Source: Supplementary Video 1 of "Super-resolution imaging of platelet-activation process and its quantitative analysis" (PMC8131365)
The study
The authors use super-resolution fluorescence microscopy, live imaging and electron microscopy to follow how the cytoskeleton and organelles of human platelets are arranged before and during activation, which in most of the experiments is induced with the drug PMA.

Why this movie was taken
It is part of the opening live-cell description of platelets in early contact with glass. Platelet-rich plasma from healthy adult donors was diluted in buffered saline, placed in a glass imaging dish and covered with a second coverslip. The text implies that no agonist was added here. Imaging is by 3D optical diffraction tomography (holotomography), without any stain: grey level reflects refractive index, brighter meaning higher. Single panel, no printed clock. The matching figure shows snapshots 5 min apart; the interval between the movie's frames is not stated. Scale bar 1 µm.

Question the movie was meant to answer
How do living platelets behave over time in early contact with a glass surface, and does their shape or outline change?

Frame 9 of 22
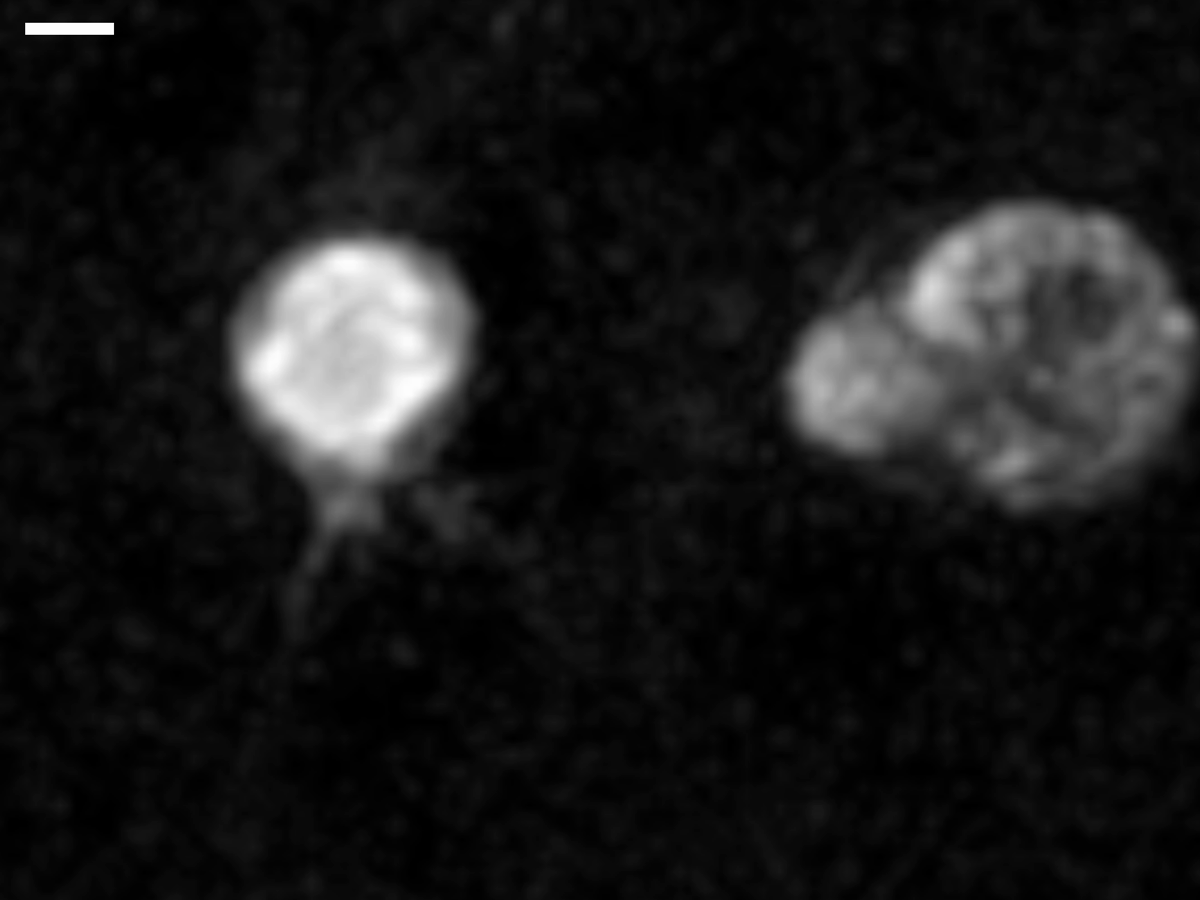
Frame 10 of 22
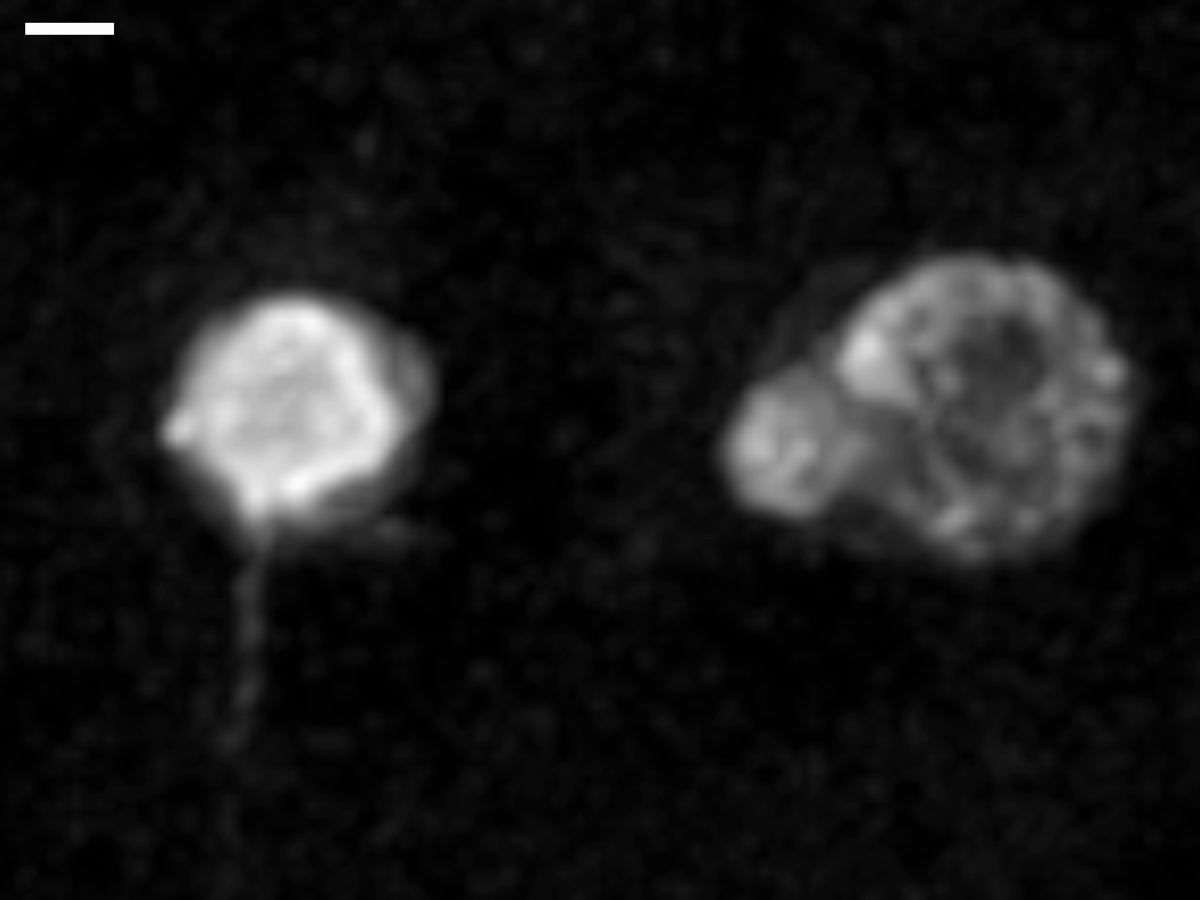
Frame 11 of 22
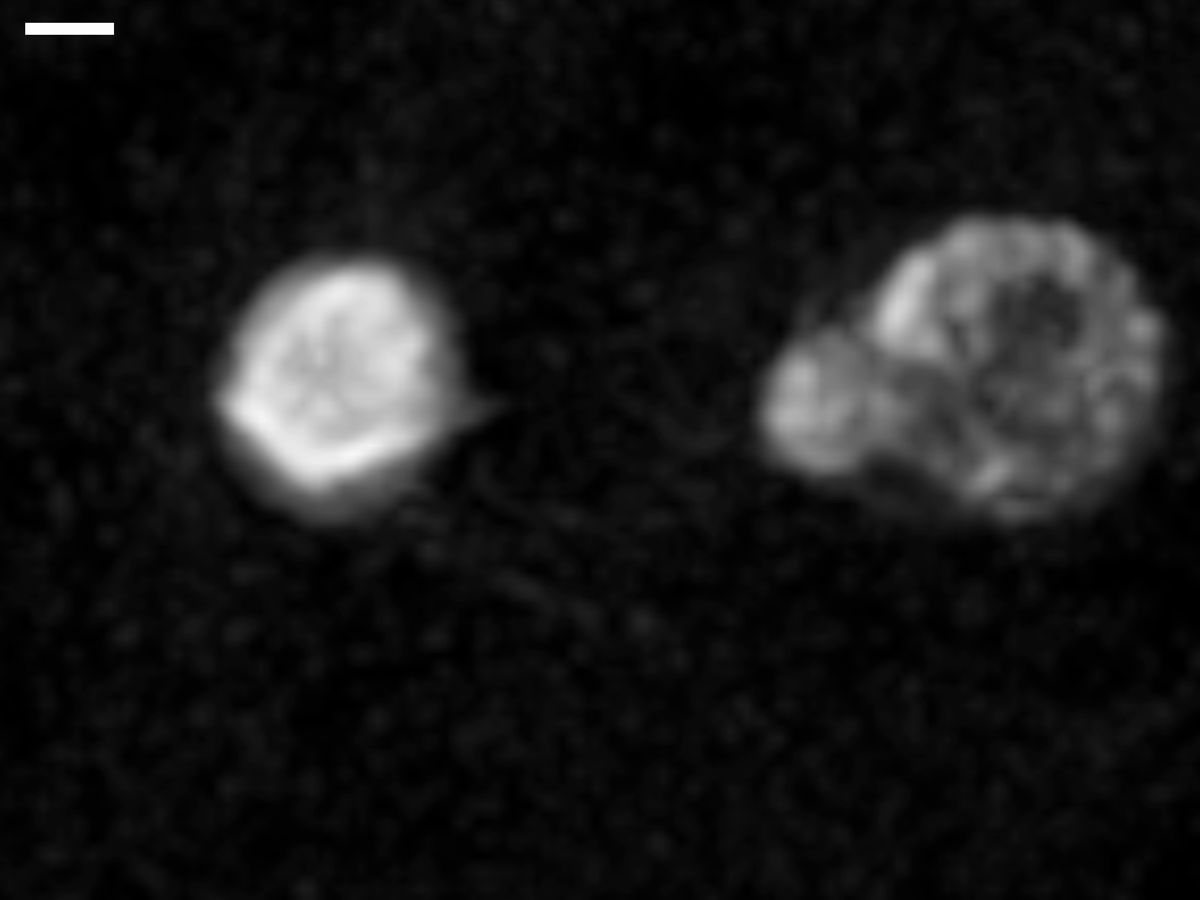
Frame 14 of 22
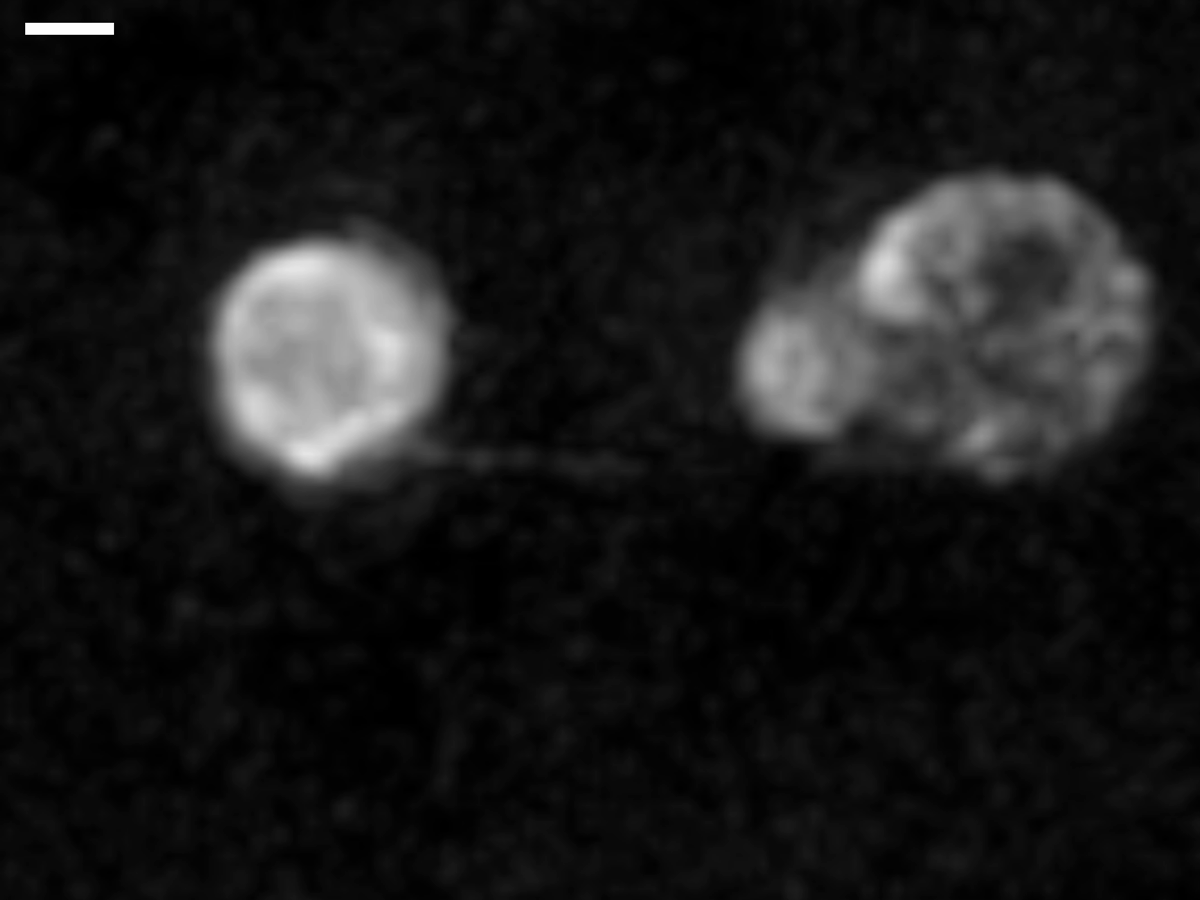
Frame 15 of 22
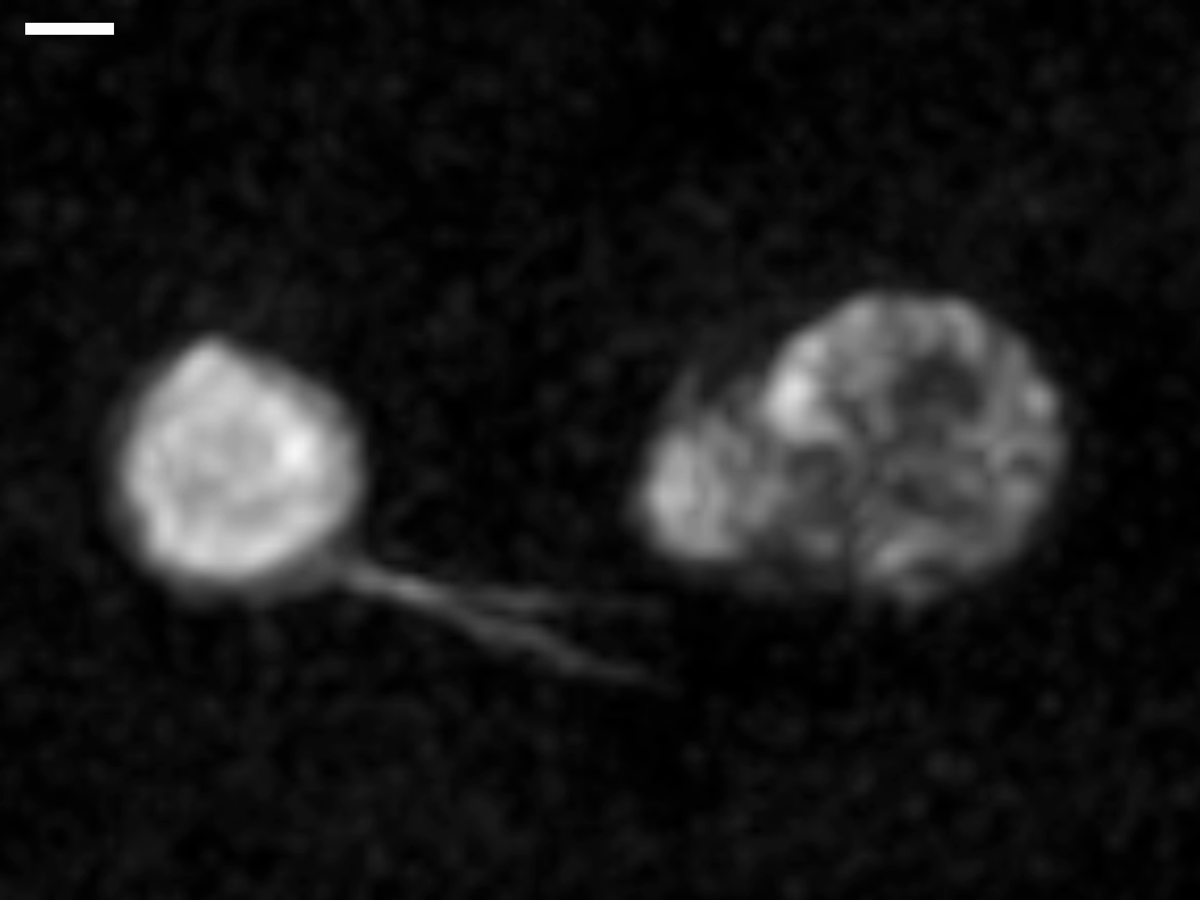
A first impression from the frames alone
The root of the processes travels around the cell edge while the cell's contents hardly turn. The notes treat the motion mostly as processes pivoting at a base. Read in order, the root itself appears to move: it lies on the lower edge in frames 9-12, at the lower corner facing the neighbour in frames 13-16, and at or above mid-height on the neighbour-facing side in frames 18-22. By eye this is roughly 100° or more of edge. Over frames 12-18 a dense patch on the neighbour-facing side stays near the same angle (about 10° drift), while the root moves by very roughly 60-80°, or about 1.5-2 µm of edge. If real, the base is not locked to the internal architecture: it could slide in the membrane or cortex, be carried by cortical flow, or the contents could counter-rotate inside a turning shell. Platelet filopodia are usually thought of as rooted in the actin cortex, so a mobile root would be unusual. A tilt about an in-plane axis, or different processes entering the section, could mimic it.

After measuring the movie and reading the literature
Platelet process root shifts; sliding not shown
In one platelet the long processes meet the cell edge at different places over time, but part of that is a swap between two processes present together, and the internal measurements disagree too much to say whether the rest is a root sliding past the contents or the cell turning.

The deciding test, following root and granules in the 3D tomograms, cannot be run here. Everything below comes from one platelet in a 2D display.

The first reader saw the root of the long processes travel about 100 degrees around the cell edge while the contents hardly turned. The change of place is real. Around the cell centre, processes meet the rim near -95 to -105 degrees in frames 9-10, near -40 in frames 13-17 and around 0 in frames 19-22. Line fits give a common apex at -46 degrees for frames 13-16 and at 0 for frames 19-22, and no single anchor fits the whole span as well. The neighbour's pattern does not rotate through frame 15.

The 100 degrees is too much. In both frames that show the process at -100, a second is already present near -61 or -52. About 40 degrees is therefore a change in which process is seen. What remains is about 45 degrees over frames 13-22. By the end there are two contacts, not one root.

Whether the contents stay behind cannot be decided. Over frames 12-18 they do turn little: +12 degrees by the dense patch, +14 by correlation. The root moves +24 from frame 13 to 18; the larger +60 needs the unlinked stub of frame 12. Going on, the same patch reaches +42 by frame 22, against +44 for the root, and direct correlation gives +31 to +41 for frames 13-19 and +21 to +25 for frames 15-19, close to the root's +29 and +34. But other measurements go against a shared turn. Consecutive steps over frames 13-19 sum to only +12. Of three internal patches that could be linked to frame 22, one moved with the root and two did not. No matching turn is found after frame 18 in frames 20-22, and frames 20-22 turn the other way by 15-19 degrees. The root-patch offset also drifts by 2.1 ± 1.0 degrees per frame, in the direction of slip (nominal p = 0.06).

My reading, an inference at about 50%, is that nearby flexible processes pivot, come in and out of view, and are moved by a turn or tilt of unknown size. Sliding of the base is about 18%. Nothing here tests actin, myosin or membrane flow.

Fig. 1a pictures the changing positions, without measuring roots or contents. SI Fig. S1 shows no such processes. The other live movie's process stays in place for 12 frames. Laterally moving filopodia are known in migrating cells (PMC2910478). What is left as new is small.

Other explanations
1. Replacement or different processes entering the view as the whole account (about 25%). For: two roots in f9-10, faint f11 and f14, short stub in f12. Against: a pair with gradually changing direction in f15-22.
2. True sliding of the base in membrane or cortex, including cortical flow (about 18%). For: f13-18 root +24 against patch +15; f12-18 +60 against +12; offset slope 2-3 deg/frame; consecutive correlation f13-19 only +12 against root +29; 2 of 3 linked patches do not follow the root. Against: direct correlation f13-19 and f15-19 accounts for most of the root shift; f17-18 roots are extrapolated; f12 stub unlinked.
3. Counter-rotation of contents inside a turning shell (about 5%). For: f20-22 pattern turns -15 to -19 deg. Against: no shell landmark was trackable, so untested.
4. Field rotation or registration error (about 2%). Against: neighbour -1 to +3 deg per frame in f5-15; not checked reliably after f15.

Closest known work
Nearest: PMC2910478 (opened, passages): lateral filopodia move along the lamellipodium of migrating cells while others are stationary. Same: a filopodium's place at the edge changes. Differs: spread migrating cells with labelled actin.
PMC7296148 (opened, passages): lateral drift of actin bundles and filopodia set mainly by lamellipodial retrograde flow; cites Oldenbourg 2000 on growth cones. Differs: disk-shaped fibroblasts with a lamellipodium.
PMC8960877 (opened, passages): filopodia twist, rotate and sweep about their base. Same: large swings of direction. Differs: no sliding root in the passages read.
PMC7281675 (opened, passages): live platelets extend transient filopodia; no root motion or rotation found.
PMC4776100 (opened, passages): filopodia endpoints of spreading platelets over time; root against contents not treated in the passages read.
PMC7526686 (search listing only): optical diffraction tomography of mouse platelets.
Left as new: at most a rough 2D description of a shifted contact site in one rounded human platelet without a visible lamellipodium.

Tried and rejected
My first reading, that root and contents co-rotate, was weakened by its own test: only 1 of 3 linked patches follows the root, and correlation finds no matching turn after f19. A single fixed anchor for f13-22 was rejected (rms 31 px against 8 px for f13-16). Field rotation was rejected for f5-15. Outline spikes appear and vanish and could not serve as cortical landmarks.

